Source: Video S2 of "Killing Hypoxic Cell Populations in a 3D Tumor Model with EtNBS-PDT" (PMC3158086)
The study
The authors grow OVCAR-5 human ovarian cancer cells on a Matrigel bed as a 3D model of avascular metastatic nodules, and test photodynamic therapy (PDT) with the cationic photosensitizer EtNBS, which is activated by red light.

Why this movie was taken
To follow the structural response of large nodules continuously after treatment. Day 13 nodules were incubated with EtNBS (500 nM, 4.5 h), then irradiated at 10 J/cm² (652 nm); filming starts immediately afterwards. Imaging is label-free time-lapse optical coherence tomography: contrast comes from light scattering, with no fluorescent marker. The display is grayscale on a light background; dark probably means stronger scattering, but the paper does not state this. Single panel: each frame is one xz (vertical) cross-section through three nodules sitting in the Matrigel bed, with medium over the gel; only part of the gel depth is shown. Field 2.13 mm × 0.678 mm. Printed clock 0.00 to 26.75 hrs, 108 frames, so about 15 min apart. Shaking of the gel causes slight image warping.

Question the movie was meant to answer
Does the structure of the nodules change after EtNBS-PDT, and if so when, where and how?

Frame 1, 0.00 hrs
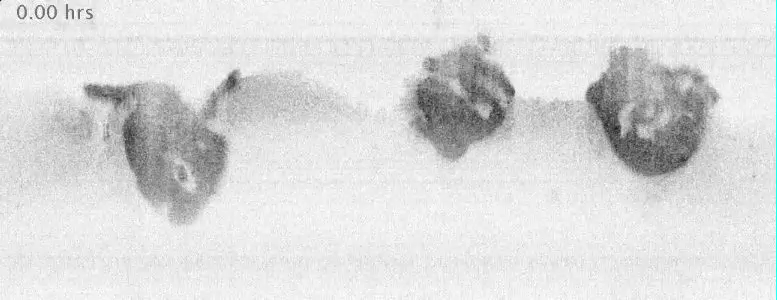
Each of these nodules is a multicellular mass of OVCAR-5 cells, grown for 13 days in Matrigel as a stand-in for a small ovarian metastasis without blood vessels. Its cells hold to one another and to the matrix, and oxygen and nutrients reach them only by diffusion. At roughly 300 µm across, these nodules are large enough that their inner cells are probably hypoxic and slow-cycling, which makes them hard to treat. In other work, EtNBS, a small cationic dye, penetrates such cores, accumulates largely in lysosomes, and on red illumination generates reactive oxygen species, retaining some activity at low oxygen. The movie asks whether that damage breaks up nodule architecture, and where it starts.

The light dose has just ended, and the nodules still hold together as compact, strongly scattering bodies with mostly clear borders against the gel. Their tissue is not uniform: weakly scattering pockets lie inside all three, probably fluid-filled lumens or cell-poor, perhaps necrotic regions. Lobes project from the upper surfaces, and the left nodule carries two arm-like extensions, possibly cell outgrowths. With no pre-treatment frame, I can't exclude very early damage, but these features more likely reflect growth. Molecular injury may already be under way; scattering would reveal it only once structure changes.

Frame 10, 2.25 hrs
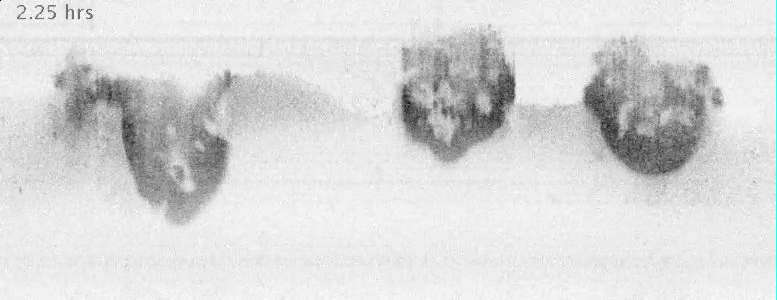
The middle nodule is losing its dense interior within hours of the light dose, while its rim holds. Small weakly scattering pockets appear in its core by 0.50 h, then spread and merge over the next hour or so into a ragged cavity. The flanks and lower tip in the gel still scatter strongly. Because the lower outline and one older pocket stay in place, drift of the slice is an unlikely explanation.

Such early onset suggests acute photodamage: reactive oxygen species probably rupture lysosomes and membranes, so core cells swell, lyse or lose contact and fluid replaces packed tissue. Scattering alone cannot separate death from detachment. Core damage fits dye penetration and activity at low oxygen, but does not prove either.

The same nodule's upper face broadens into a loose cap in the medium, probably of loosening cells and debris released where gel gives no support. The left nodule's outer arm frays into a clump from about 1.25 h, and its inner arm, facing the middle nodule, steadily loses scattering tissue. One small pocket joins those already in its body at 0.00 h. The right nodule changes least, so the response is uneven.

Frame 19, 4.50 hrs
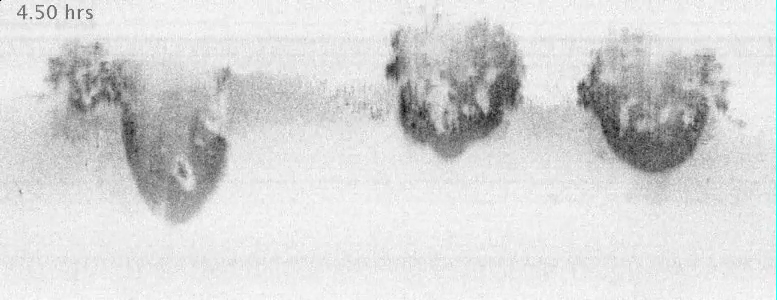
The damage is now spreading as disaggregation of the nodules' exposed upper parts, while their gel-embedded bases hold. In the middle nodule the cap thins and widens: from about 3 h a dense clump bulges from the shoulder facing the left nodule, probably cells rounding up and losing adhesion. The core cavity now merges upward with the thinned cap and contains small dense fragments, but barely deepens, so the fast hollowing has slowed.

Shedding now reaches the other nodules. The left one's outer arm breaks into separate clumps, its inner arm has thinned almost to nothing beside a pale gap, and small particles trail from the right one's shoulder. Speckled scatterers collect on the gel beside the middle nodule, probably settling cells or debris, though gel movement into the slice could contribute.

The bases may persist because matrix confines dying cells as well as supporting live ones, so intact outlines don't show survival. In the left nodule the newest small pocket fades, so it was not a lasting cavity, while the older shoulder pocket and the fragment-containing one remain. Its embedded body is thus nearly unchanged while both arms come apart.

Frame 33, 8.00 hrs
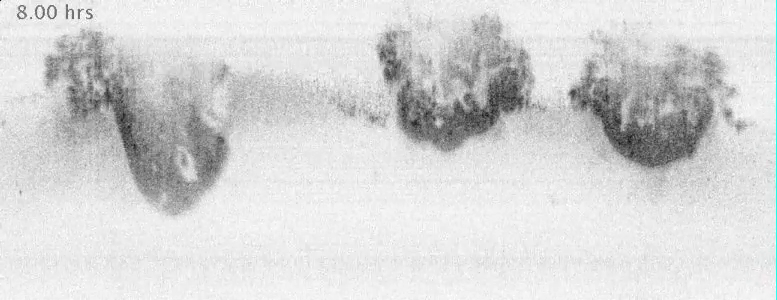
The nodules keep coming apart at their exposed upper parts, but gradually, and fragments now seem to be collecting rather than only spreading. The middle nodule's cap splits into separate clumps that lean outward, widening it by about 15%, and its flank facing the right nodule bulges over the gel. Dying cells are probably losing adhesion there, where no matrix holds them.

Its core cavity doesn't deepen. From about 5.75 h dense fragments occupy the deepest notch, and by 8 h the floor lies farther above the lower tip, with only a small pocket below. Sinking cells and debris could fill it, though surviving cells closing in or a slight shift of the slice would look similar. So the early hollow was not a steadily growing hole.

Speckled scatterers thicken along the gel on both sides of this nodule, and clumps gather beside the right one's shoulder, supporting the settling explanation. The left nodule's inner arm is no longer distinguishable from about 5.25 h. All three bases rise by 10 to 15 µm, yet a fleck in the gel below the right nodule's flank keeps its level, so tissue shortening may contribute as well as local gel movement. The bases remain compact, which still doesn't establish viability.

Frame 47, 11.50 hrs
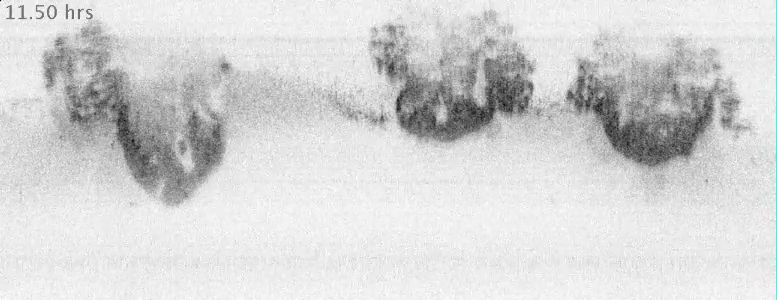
The middle nodule is now splitting along a discrete plane, and its embedded base begins to open from within. By 9.25 h a narrow, weakly scattering cleft separates the flank facing the right nodule from the central cap, and it persists to 11.5 h. The opposite shoulder clump also stands off from the base across a deepening notch. Cells probably lose adhesion in groups, so cohesive clumps part while fluid fills the gaps. Below, the base rounds its lobed underside into a smooth bowl, perhaps by contraction or gel relaxation, though a small slice shift could contribute. From about 11 h a round pocket opens in this otherwise dense bowl, so cell loss or detachment is probably no longer confined to exposed tissue.

In the left nodule, change reaches the embedded body: its lower part becomes denser while the tissue above pales, a small pocket appears near the outer flank, and the narrow notch already present at its tip deepens. Local compaction and cell loss could explain this, as could changing shadow from above. The older pocket remains. At its inner shoulder, where the arm had faded, strongly scattering tissue reappears from about 10.25 h, perhaps shed cells collecting there.

The right nodule sheds more distinct shoulder clumps over a base that holds together. Survival is still unresolved.

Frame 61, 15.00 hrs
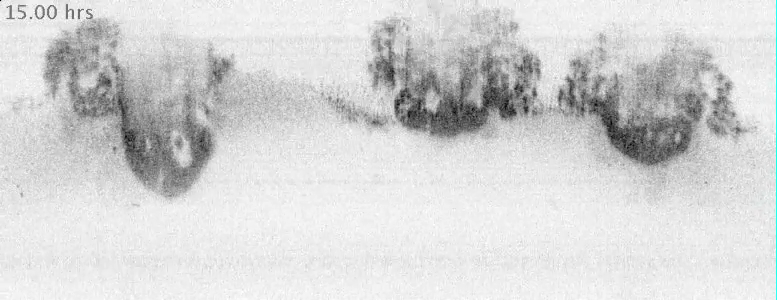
The nodules are now shrinking at their embedded bases while their upper tissue separates. The left body narrows by roughly a tenth, almost entirely from the side facing the middle nodule, and its tip rises about 14 µm although a fleck in the gel just below stays level. So this is probably tissue compacting or losing peripheral cells rather than gel lifting it, though a small slice shift could contribute. Its fragment-containing pocket persists, the tissue at the tip grows denser, and the smaller pocket near the outer flank is still open. Above this dense bowl the body stays pale, from thinning or shadow, and the granular clump at its inner shoulder thickens.

From about 13 h, a cavity opens inside the left outer clump, leaving a granular rim, as if cells were losing contact and fluid were entering. The right nodule's shoulder clumps move outward, and by 14.5 h a clear gap separates one from a narrower base that holds several small pockets. In the middle nodule, the flank clump spreads over the gel and turns granular, while the pocket in the embedded base enlarges upward under a thinning roof. Breakup thus continues into smaller cell groups, probably through failing adhesion; viability remains unknown.

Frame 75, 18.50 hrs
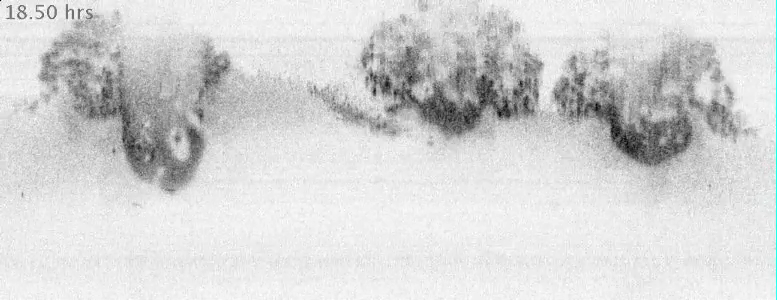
Breakup now removes part of the middle nodule's embedded base, which until now had only opened an internal pocket. Its side lobe facing the left nodule thins from about 16.75 h and is gone as a dense lobe by 18 h, leaving a base narrower by roughly a third. The pocket beside that lobe loses its wall at the same time and merges with the loose tissue above. The opposite flank and notch barely move, so a slice shift alone is unlikely, though local gel movement could contribute. Cells there probably lost adhesion and dispersed, or were drawn up into the cap, which bulges outward on that side and turns granular. The debris band on the adjacent gel lengthens, as settling fragments would produce.

In the left nodule, the body narrows slightly further from the side facing the middle nodule, again with its tip notch and fragment-containing pocket in place, and further small pockets appear near the outer flank, so matrix contact isn't fully protecting this tissue. The granular clump at its inner shoulder becomes denser. Its outer clump's cavity narrows between granules, while from about 17 h an arc-shaped gap opens above it and lifts off a thin outer rim. The right base hardly changes width while its shoulder gap widens. Damage is still progressing, but viability remains unresolved.

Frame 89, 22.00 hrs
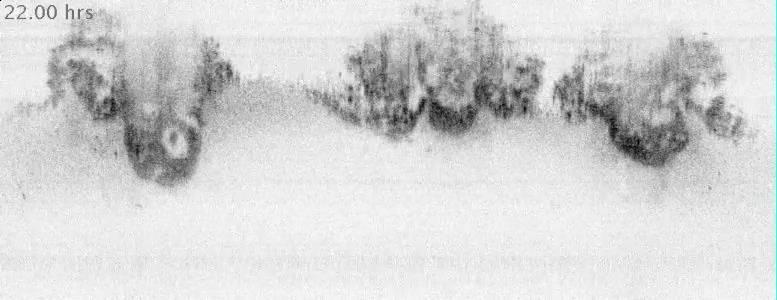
The middle nodule's loosened tissue is now settling onto the gel and parting from what is left of its base. Between 19 and 20.75 h, the granular flank facing the left nodule extends down to the debris band, filling the space its side lobe had vacated. By 21.5 h a cleft separates this flank from the base. Loosely attached cells probably sink there, although tissue entering the slice could look similar. The base narrows further and a pale zone opens above it, leaving a shallow dense cup, so cells are probably also detaching from its upper side.

In the left nodule, the arc-shaped gap in the outer clump widens and joins the older cavity, leaving a dense core under a thin rim, as if the clump were delaminating. The tip notch persists with little change, as does the fragment-containing pocket, which has become rounder. At the inner shoulder the granular clump remains dense. The right nodule's outer shoulder clump separates from the tissue above, its opposite shoulder thins, and its base pales from above. Embedded remnants are thus still eroding, but scattering cannot show whether their cells live.

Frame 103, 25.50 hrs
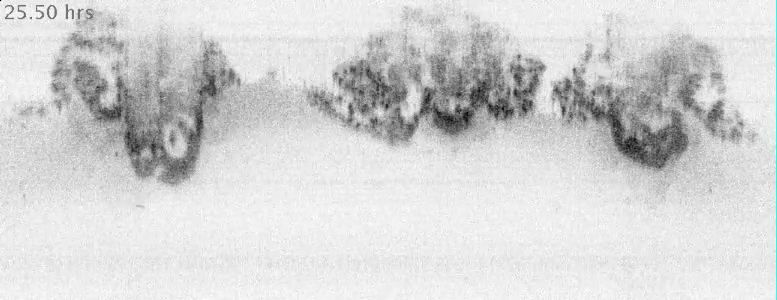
The nodules are still coming apart a day after treatment, but now mainly by internal loosening, since all three embedded bases keep nearly the same width. In the middle nodule, the cleft beside the base opens into a clear pocket by 23.25 h and stays open. The neighbouring flank bulges outward and breaks into coarse grains with pale gaps, as expected if small cell groups lose contact and fluid enters between them. The dense cup below thins only slightly.

In the left nodule, the long-standing tip notch remains, and small pockets near the outer flank stay patchily visible above it, so this side of the body is probably still losing cells. The older fragment-containing pocket keeps its place and size, which argues against a large slice shift, and the granular clump at the inner shoulder persists. The right nodule's outer shoulder opens a wider gap above its settled clump.

Photodamage probably triggered this prolonged loss of cohesion, but without an untreated control or a viability marker, neither cause nor death is proven here.

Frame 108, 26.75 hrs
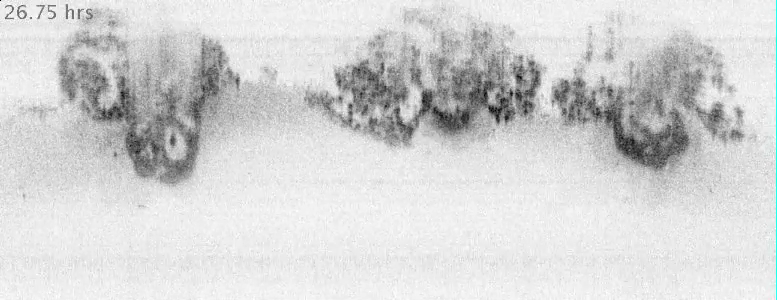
The nodules change little over this last hour, so breakup continues slowly with no sign of recovery. In the right nodule, the dense base and the pale space above it hold almost steady, so any further loss of cells from its upper side is too slow to see here. The middle nodule's dense cup thins a little further between coarse, granular flanks. In the left nodule, the outer clump keeps its curved cavity between rim and core, the granular clump stays on the inner shoulder, and the fragment-containing pocket and the tip notch persist.

Across the movie, the middle core hollowed within about two hours while exposed upper tissue began to loosen; that tissue then broke into clumps, and embedded bases eroded later and unevenly, partly by opening internal pockets and partly by losing tissue from their sides. Early photodamage followed by slow loss of adhesion probably explains this sequence. The compact remnants could hold live or dead cells; testing that needs a viability marker and untreated controls.

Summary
The OVCAR-5 nodules are avascular tumour tissue held together by cell–cell adhesion and anchored in Matrigel. In other work, light-activated EtNBS disrupts lysosomes and can kill cells at low oxygen (PMC5043181). At 0.00 h all three nodules are compact, with pockets already inside them. The middle core begins opening by 0.50 h and is a ragged cavity by 2.25 h, probably as cells lyse or detach; it later partly fills with fragments. By 4.50 h upper tissue is loosening in all three nodules, and the left nodule's inner arm has almost gone. From about 8 to 15 h upper tissue parts into clumps, some of which probably settle on the gel; a granular clump gathers on the left nodule's inner shoulder from 10.25 h. The embedded bases erode later: a pocket opens in the middle base from 11 h, the left body narrows by 15.00 h, and the middle base loses a lobe by 18 h. By 26.75 h the middle nodule's tissue spans about twice its original width around a thin, dense cup, while shrunken bases persist in the others. The sequence suggests early injury followed by slow failure of adhesion. No recovery is visible.

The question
The movie answers the descriptive question partly, and fairly clearly. Structure does change: it starts within the first hour in the middle core (0.50–2.25 h), is evident in exposed upper tissue of all three nodules by 4.50 h, and reaches embedded bases from about 11 h, with clear loss of base tissue by 15.00–22.00 h. Comparing 0.00 with 26.75 h shows the breakup best. Only the middle nodule hollows rapidly, so early core loss is not general here. One slice through three nodules, with uneven gel movement and possible shadowing, limits the measurement of size. Without dark, light-only or untreated controls, the movie cannot attribute the change to PDT, and scattering cannot establish cell death.

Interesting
1. The left nodule's fragment-containing pocket survives from 0.00 to 26.75 h while tissue around it erodes. It may be a lumen lined by cohesive cells, or an old necrotic space. In other work, lumen-containing OVCAR-3 spheroids carry more E-cadherin and break up less under flow (PMC11949850), so a true lumen might mark tougher tissue. Persistence is well supported; its identity is uncertain. Staining for E-cadherin, ZO-1 and cleaved caspase-3, with 3D OCT, could decide.

2. Embedded bases outlast exposed tissue. Matrix may sustain adhesion and survival or merely confine dead cells; light, dye or oxygen gradients could also differ. The paper's uptake movie shows dye entering day 13 nodules from the rim inward, with the largest filling last. I am fairly confident of the pattern, not the cause. Compare fully embedded nodules, block β1 integrin, map dye and oxygen, and add a viability stain.

3. Tissue often parts as multicellular clumps, some coming to rest on the gel. Some cell–cell adhesion may outlast attachment to the nodule, and any living clumps could seed new growth. Clump formation is clear; viability is unknown. Live/dead imaging, E-cadherin imaging and replating collected clumps would test this.

